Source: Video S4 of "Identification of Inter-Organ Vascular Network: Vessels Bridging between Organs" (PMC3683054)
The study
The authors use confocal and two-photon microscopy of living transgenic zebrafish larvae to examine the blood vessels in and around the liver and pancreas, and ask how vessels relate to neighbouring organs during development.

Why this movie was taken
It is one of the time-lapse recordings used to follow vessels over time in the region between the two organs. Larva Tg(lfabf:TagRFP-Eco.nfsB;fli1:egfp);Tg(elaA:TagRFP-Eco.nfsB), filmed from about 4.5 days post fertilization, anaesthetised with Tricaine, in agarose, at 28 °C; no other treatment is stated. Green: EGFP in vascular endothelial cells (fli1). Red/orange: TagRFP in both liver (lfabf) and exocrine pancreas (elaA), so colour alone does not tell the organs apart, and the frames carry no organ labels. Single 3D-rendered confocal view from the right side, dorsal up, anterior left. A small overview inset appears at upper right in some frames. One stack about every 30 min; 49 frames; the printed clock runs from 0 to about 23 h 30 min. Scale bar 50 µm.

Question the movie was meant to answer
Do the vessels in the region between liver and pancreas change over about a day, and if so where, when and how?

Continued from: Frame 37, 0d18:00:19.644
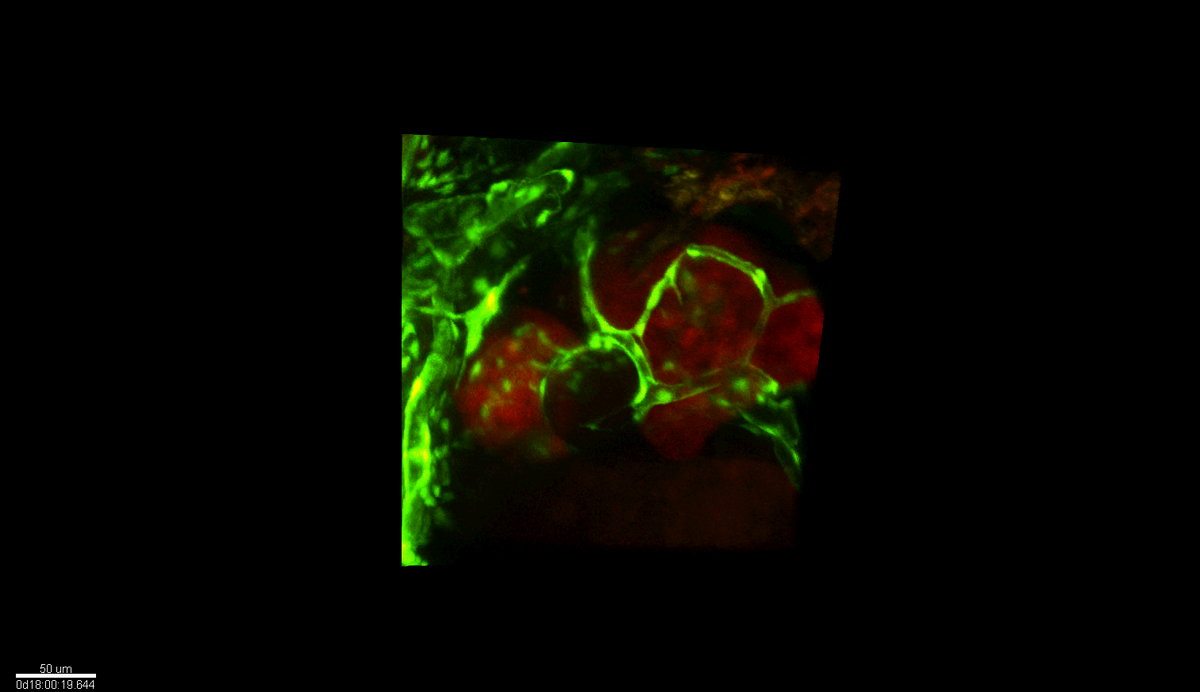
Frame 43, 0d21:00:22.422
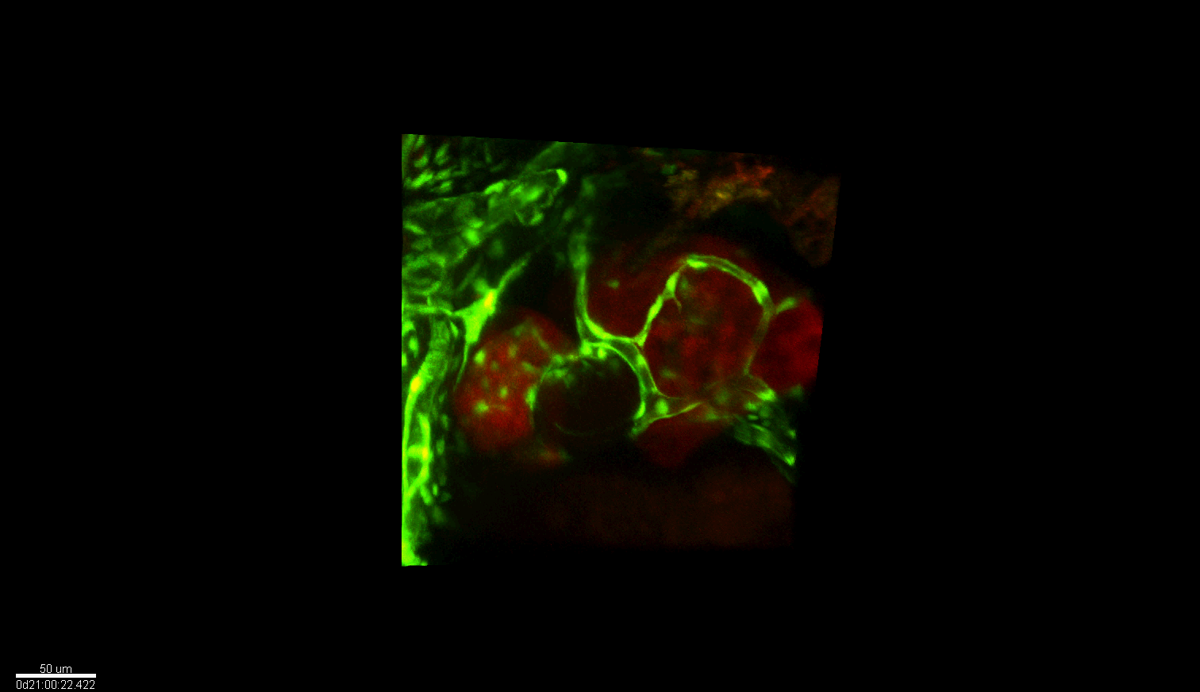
The endothelium on the ventral side of the unlabelled body changes from a spiky node into a smooth arc. At 18 h 30 min the node and its processes already span most of the way to the junction; by 19 h 30 min to 20 h they have become one thin line that follows the body's edge and runs to the junction's ventral tip. This looks like a probing cell or process flattening onto a surface, which supports guidance by the body. The arc then fades by 21 h without vanishing, so it is not a second vessel on this evidence, and a shift in depth could explain the fading.

The connection between the probable liver and probable pancreas holds while the unlabelled body beneath it appears to enlarge, from about 59 µm across at 18 h to 67 µm at 21 h. Filling would fit a gallbladder, but a shift in depth could also expose a wider section. By 20 h 30 min to 21 h the bridge looks less like one strand and more like a mottled band of endothelial patches over the body's dorsal-anterior surface. Its cells may be spreading into a small network, though tilting of that surface could break up the signal. I still cannot see a lumen or flow.

In the probable pancreas, the dorsal arc stays continuous and its inward branch remains in view. The interlobar vessel fades posteriorly only at the end as the lobes shift, so I would not call that regression.

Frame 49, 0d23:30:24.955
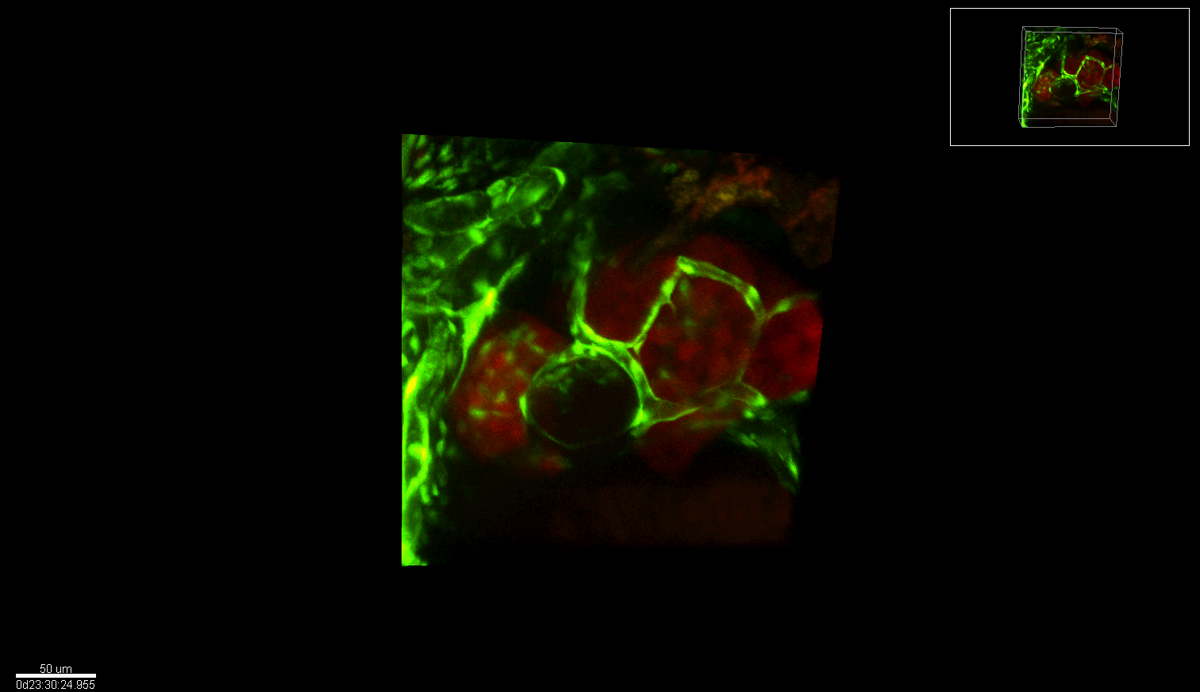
Endothelial cells, or other fli1-positive cells, now almost completely outline the unlabelled body between the two organs. The ventral arc brightens at 21 h 30 min and is brightest and unbroken at 22 h, then dims at 22 h 30 min and is interrupted near the junction at 23 h. At 23 h 30 min a thin line again joins the junction's ventral tip to the liver-facing line in a nearly closed ring, faint on the junction side. Its recurrence along one smooth edge argues for a lasting structure, with depth or motion probably causing the fading. The dorsal bridge also reads as a continuous line again, with EGFP patches spread below it over the body's surface, so its cells have probably formed a covering network rather than a single direct vessel.

The arcs of the probable pancreas show paired bright edges, as expected of vessel walls around a lumen; the ventral rim is a single fine line and may be non-endothelial. The body stays round at about 70 µm across, fitting a filled gallbladder, whose expansion could have exposed part of this rim.

Over the day, remodelling concentrated in this gap: patches gathered from about 1 h 30 min and a lasting bridge formed after 9 h. In the pancreatic scaffold, which otherwise persisted, the break in the dorsal arc closed. Perfusion remains untested.

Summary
In zebrafish generally, the left subintestinal vein drains into the liver as the hepatic portal vein (PMC4689221). Here, fli1:EGFP endothelium already ran around the probable pancreatic lobes at 0 h, converging on an anterior junction, with no visible vessel across the gap to the probable liver. That scaffold persisted all day, although lobe movement and depth changes hid parts of it. Its one clear change was at the apex of the dorsal arc, where two endothelial ends about 13 µm apart drew together from 4 h 30 min, touched by 9 h and read as one vessel by 12 h. In the gap, EGFP patches appeared beside the junction by 1 h 30 min and stayed, changing shape. A hair-thin process reached most of the way across from 7 h to 8 h 30 min but was lost by 9 h. A second strand touched endothelium on the liver's edge by 10 h 30 min to 11 h, persisted, and thickened by 15 h, when the endothelium visibly curved around a round, unlabelled body, probably gallbladder. Fine processes on its ventral side, seen from 15 h, formed a node by 17 h and a smooth arc by 19 h 30 min to 20 h. By 23 h 30 min, EGFP outlined the body almost completely, with patches over its surface. Sprouting, anchoring and consolidation fit this sequence, but junction proteins, lumen and flow in the bridge were not seen.

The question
Partly answered. Vessels between the organs do appear to change, mainly between the junction at the anterior edge of the probable pancreas and the facing edge of the probable liver. The gap lacks a clear vessel at 0 h and 4 h, but holds patches from 1 h 30 min and short points at 9 h. A persistent bridge is seen from about 11 h, is thicker at 15 h, and lies over a rounded body. A ventral arc joins the junction by 19 h 30 min, is unbroken at 22 h, and forms a nearly closed ring at 23 h 30 min. The changes look like extension and cell spreading, mostly from the junction. One larva, uncertain organ identity, shifting depth and unresolved flow leave new growth versus exposure of existing endothelium, and perfusion, unsettled.

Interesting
1. The unlabelled body widens from about 54 µm at 15 h to 59 µm at 18 h and 70 µm by 21 h 30 min, then holds. A filling gallbladder could stretch or guide the endothelium over it; the gallbladder lies on the right in nearly all wild-type larvae (PMC10581383), and a dark body also appears between the separately labelled liver and pancreas in another movie of this study. I am moderately sure of the apparent widening, less of the cause. A biliary reporter or fluorescent lipid label with full stacks would identify it and measure its volume; blocking its formation would test guidance.

2. The ventral rim is thin, smooth and intermittent, unlike the paired edges of pancreatic vessels, and it developed from a small node with arms. It could be an unlumenised endothelial process or a covering of non-endothelial fli1-positive cells. Confidence is low. A kdrl reporter and microangiography would separate these.

3. EGFP spots in the probable liver stay at about 15 to 17 through 9 h, then rise to about 30 by 21 h, with little change in the visible tissue area. This could be sinusoidal network growth, but a depth shift could also explain it. Confidence is low to moderate. Volume reconstruction with an endothelial nuclear reporter would show whether cells divide or migrate in.

